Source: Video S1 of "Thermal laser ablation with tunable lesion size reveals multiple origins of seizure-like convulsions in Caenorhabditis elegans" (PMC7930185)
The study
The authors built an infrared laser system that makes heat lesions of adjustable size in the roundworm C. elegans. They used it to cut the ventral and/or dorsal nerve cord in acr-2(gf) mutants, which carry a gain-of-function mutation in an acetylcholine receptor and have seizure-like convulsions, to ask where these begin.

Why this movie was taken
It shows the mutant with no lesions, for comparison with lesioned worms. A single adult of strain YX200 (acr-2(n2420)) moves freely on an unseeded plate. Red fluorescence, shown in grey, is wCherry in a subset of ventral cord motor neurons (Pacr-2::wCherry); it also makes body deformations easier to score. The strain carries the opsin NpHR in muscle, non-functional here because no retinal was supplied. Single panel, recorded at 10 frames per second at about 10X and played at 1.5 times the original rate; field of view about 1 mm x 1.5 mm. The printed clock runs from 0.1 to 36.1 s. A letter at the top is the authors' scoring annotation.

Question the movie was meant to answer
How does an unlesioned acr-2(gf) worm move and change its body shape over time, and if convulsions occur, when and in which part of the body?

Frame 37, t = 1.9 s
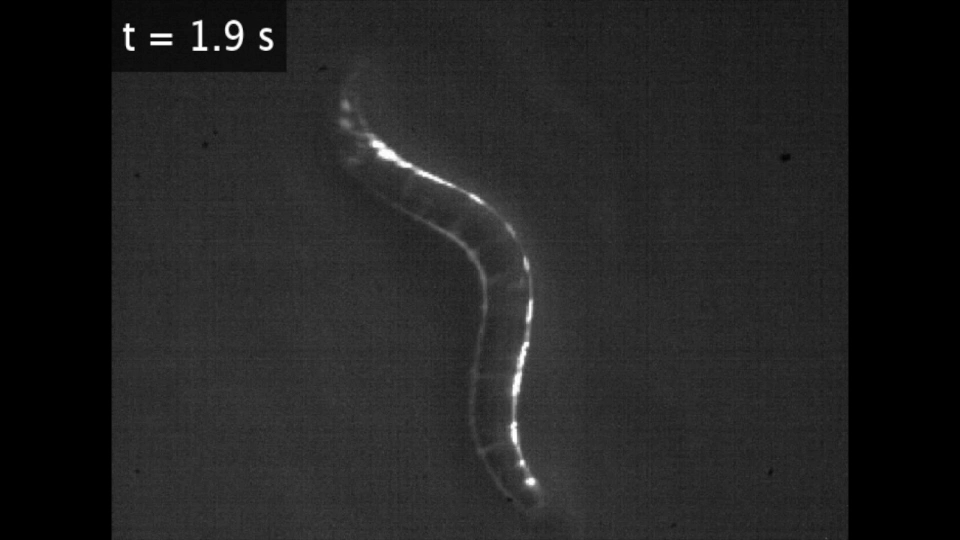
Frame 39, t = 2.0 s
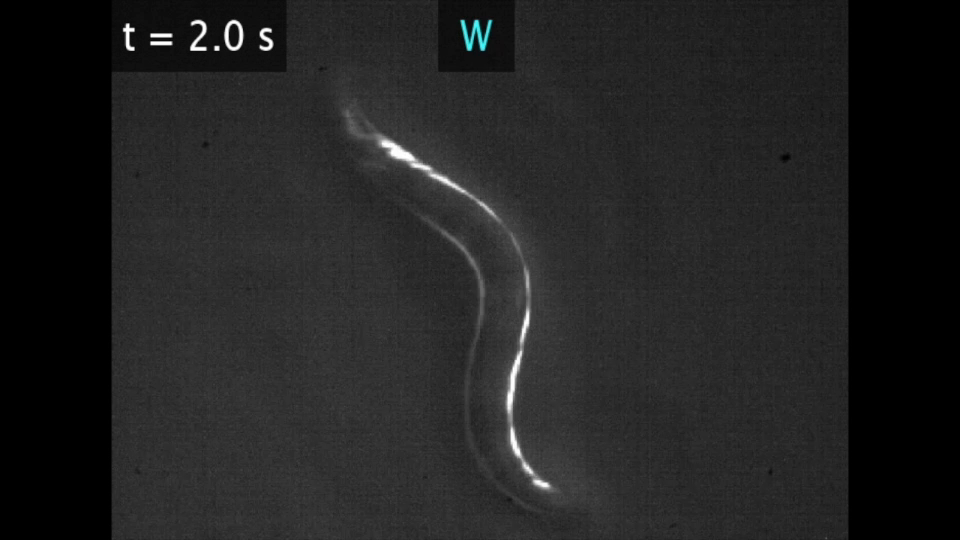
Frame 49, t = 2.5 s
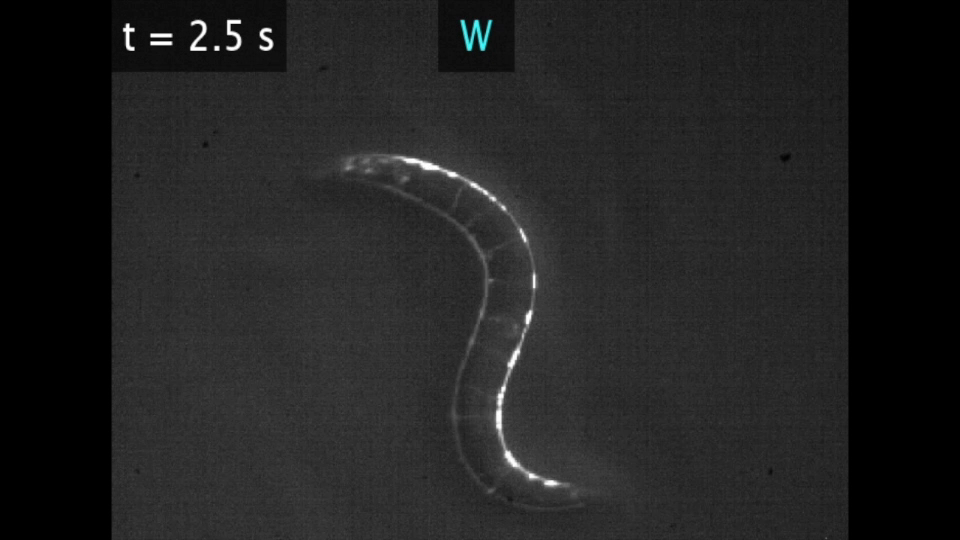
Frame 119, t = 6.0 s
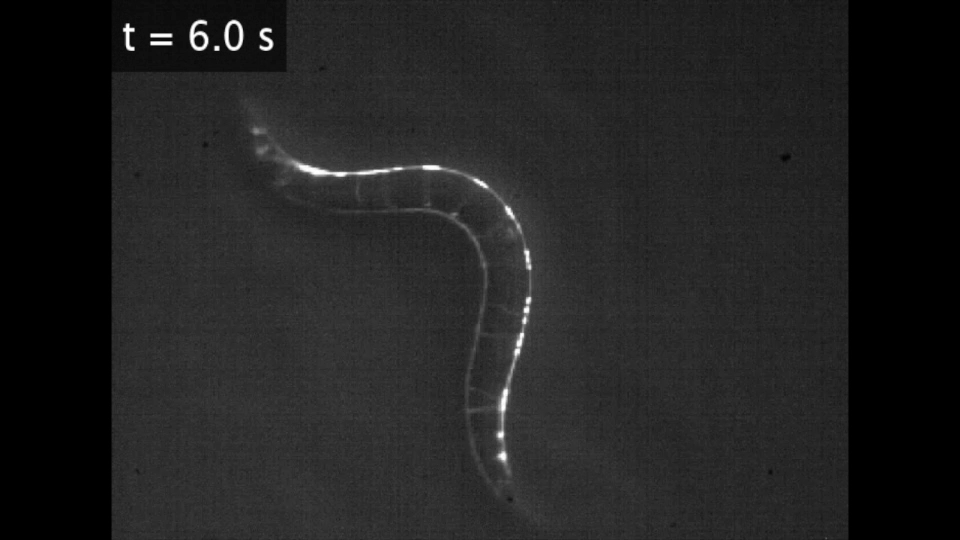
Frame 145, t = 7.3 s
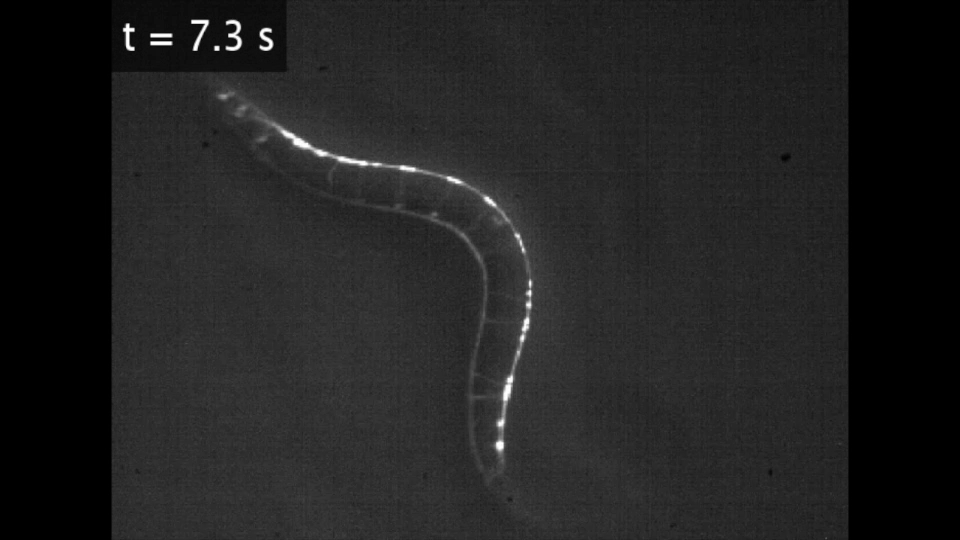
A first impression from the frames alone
Each convulsion partly rewinds the worm's posture, returning it to a shape it held seconds earlier. Seen: after shortening, the trunk slips tailward and the bends that form are not new. The posture at 2.5-4.2 s resembles that at 0.1 s, 9.3-10.3 s resembles about 7 s, 20.7 s resembles 18.6 s, and 36.1 s (ventral head curl, dorsal mid-body bend, ventral tail bend) closely resembles 31-32 s. In the sixth episode a newly made dorsal neck bend is erased and the older ventral curl returns. Established: reversal runs the bending wave back along the track and relies mainly on A-class neurons, which are among the acr-2 cells. Inference: the second phase may be a short true reversal triggered by the discharge, so the 'convulsion' would be co-contraction followed by a reversal. Passive recoil along the agar groove could look the same.

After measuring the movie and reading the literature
Convulsions throw the worm's bending wave backwards
In all four measurable convulsions (of six, in one mutant worm) the shortened body jerks tailward within about half a second and its bends end up 10-17% of the body nearer the head, so that it partly regains an earlier shape; only one of the four is a close copy of it.

First the limits: this is one worm, four of six convulsions could be measured, and no test of cause could be run. 

A crawling worm sends bends from head to tail. In this acr-2(gf) animal the bends do so between attacks, but in all four measurable attacks they end up nearer the head than at onset. I used the fluorescent motor neurons as landmarks, so each piece of curvature belongs to a known piece of body. The other two attacks are partly out of view and only compatible by eye.

The set-back is 10-17% of the traced body. The new shape is closer to one from the preceding seconds than to the onset shape: distance ratios 0.65, 0.70, 0.45 and 0.17, against a median of 1.00 at quiet times, where the lowest single value was 0.54. Only the sixth attack gives a close copy. 'Partly rewinds' is right; 'each of six' is not shown.

In three of four the body shortens before the bend pattern shifts; then the trunk jerks tailward for a few tenths of a second. In the sixth both occur together. The motion runs along the body and changes its shape, so it is not a stage shift.

The tail limits the reversal reading. In the three attacks where it is well seen, it ends within about 10 pixels of its starting place, while the head ends 19-77 pixels further back. Jospin and colleagues defined the convulsion in nearly these terms: nose backwards, tail still. Shortening along the onset path with the tail fixed explains 22-40% of the shape change, and a slide along that path explains more in three of four. A body moved back along its path must regain earlier shapes, whatever moves it. I favour that account, at about 65%.

Several measurements oppose it. A return on to recorded track is direct only in the sixth attack; posterior points in the others lie 9-13 pixels off. In three of four an actual earlier frame fits better than the slide model, and in the first attack the slide has the wrong sign. Bends are often deeper than before. A brief active backward stroke therefore remains possible, at about 25%.

The lesioned worm in Video S2 shows no consistent return, but has no forward wave to rewind. The source paper scores only time and region. Shrinking before fast movement and jerky reversals in another hyperexcitable mutant are known. What is left as new is a modest kinematic detail: the set-back of the wave, in one worm.

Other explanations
1) Short neurally driven reversal (about 25%). For: shift at nearly constant length in E2 and E5, tail included in the backward motion, peak speed several times forward speed, deeper bends, earlier frames fitting better than a passive slide in 3 of 4. Against: lasts 0.4-0.7 s, no net backward travel of the tail, forward drift resumes within about 0.5 s; the source paper attributes convulsions to B-type cells. 2) Pure shortening onto an anchored tail (about 10% as a full account): leaves 60-78% of the posture mismatch, but E6, with 85 px of shortening and a fixed tail, comes nearest to it in displacement. 3) One stereotyped convulsive posture (under 10%): post-event shapes differ by 0.22-0.57 rad against 0.31-0.58 before events; E1 and E5 alone are fairly alike (0.22). 4) Stage shift, frame repetition or tracing error (under 5%): a stage shift cannot change shape; alignment follows individual cells.

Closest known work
Nearest: PMC2787625 (opened by passages) defines an acr-2(gf) convulsion as the nose moving backwards without the tail moving. Same: head retraction with little net tail displacement. What is left as new: the headward shift of the bend pattern, the partial return to an earlier shape, and the shorten-then-slide order. Its Video S1 was not viewed, so it may show the same. PMC7986531 (opened by passages): touch-evoked shrinking in wild type and GABA mutants, tied to a switch to fast locomotion and not requiring both A and B classes. Same: co-contraction before rapid motion; differs: evoked, no posture return in the passages read. PMC6713474 (opened by passages): unc-2(gf) worms jerkily switch direction, called seizure-like; it also describes the contract-relax 'rubber band' response with small or no backward displacement. Differs: other gene, no rewinding measured. PMC3642046 (opened by passages): acr-2(gf) convulsion rates, no kinematics in the passages read. PMC5780044 (abstract only): A-class neurons drive backward locomotion.

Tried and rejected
First tracings timed out or jumped along commissures to the dorsal cord; replaced by continuity-constrained tracing and cell alignment. Frames 539-561, 673 and 675 excluded; the trace also drops length after frame 715, so E6 was read at frames 705-713. E2's overall best match (frame 37, 6.4 s earlier, itself inside E1) was not used; a 3 s window was. Nearest-point slip by quarter is biased at body ends; direct displacement was used instead. A common convulsive posture was tested and rejected. The reader's pair 20.7/18.6 s (E4) could be checked only by eye. Dust cannot register the substrate, because it stays put when the stage moves. The B-type hyperactivation paper cited by the source was not found, so an earlier description there is not excluded.

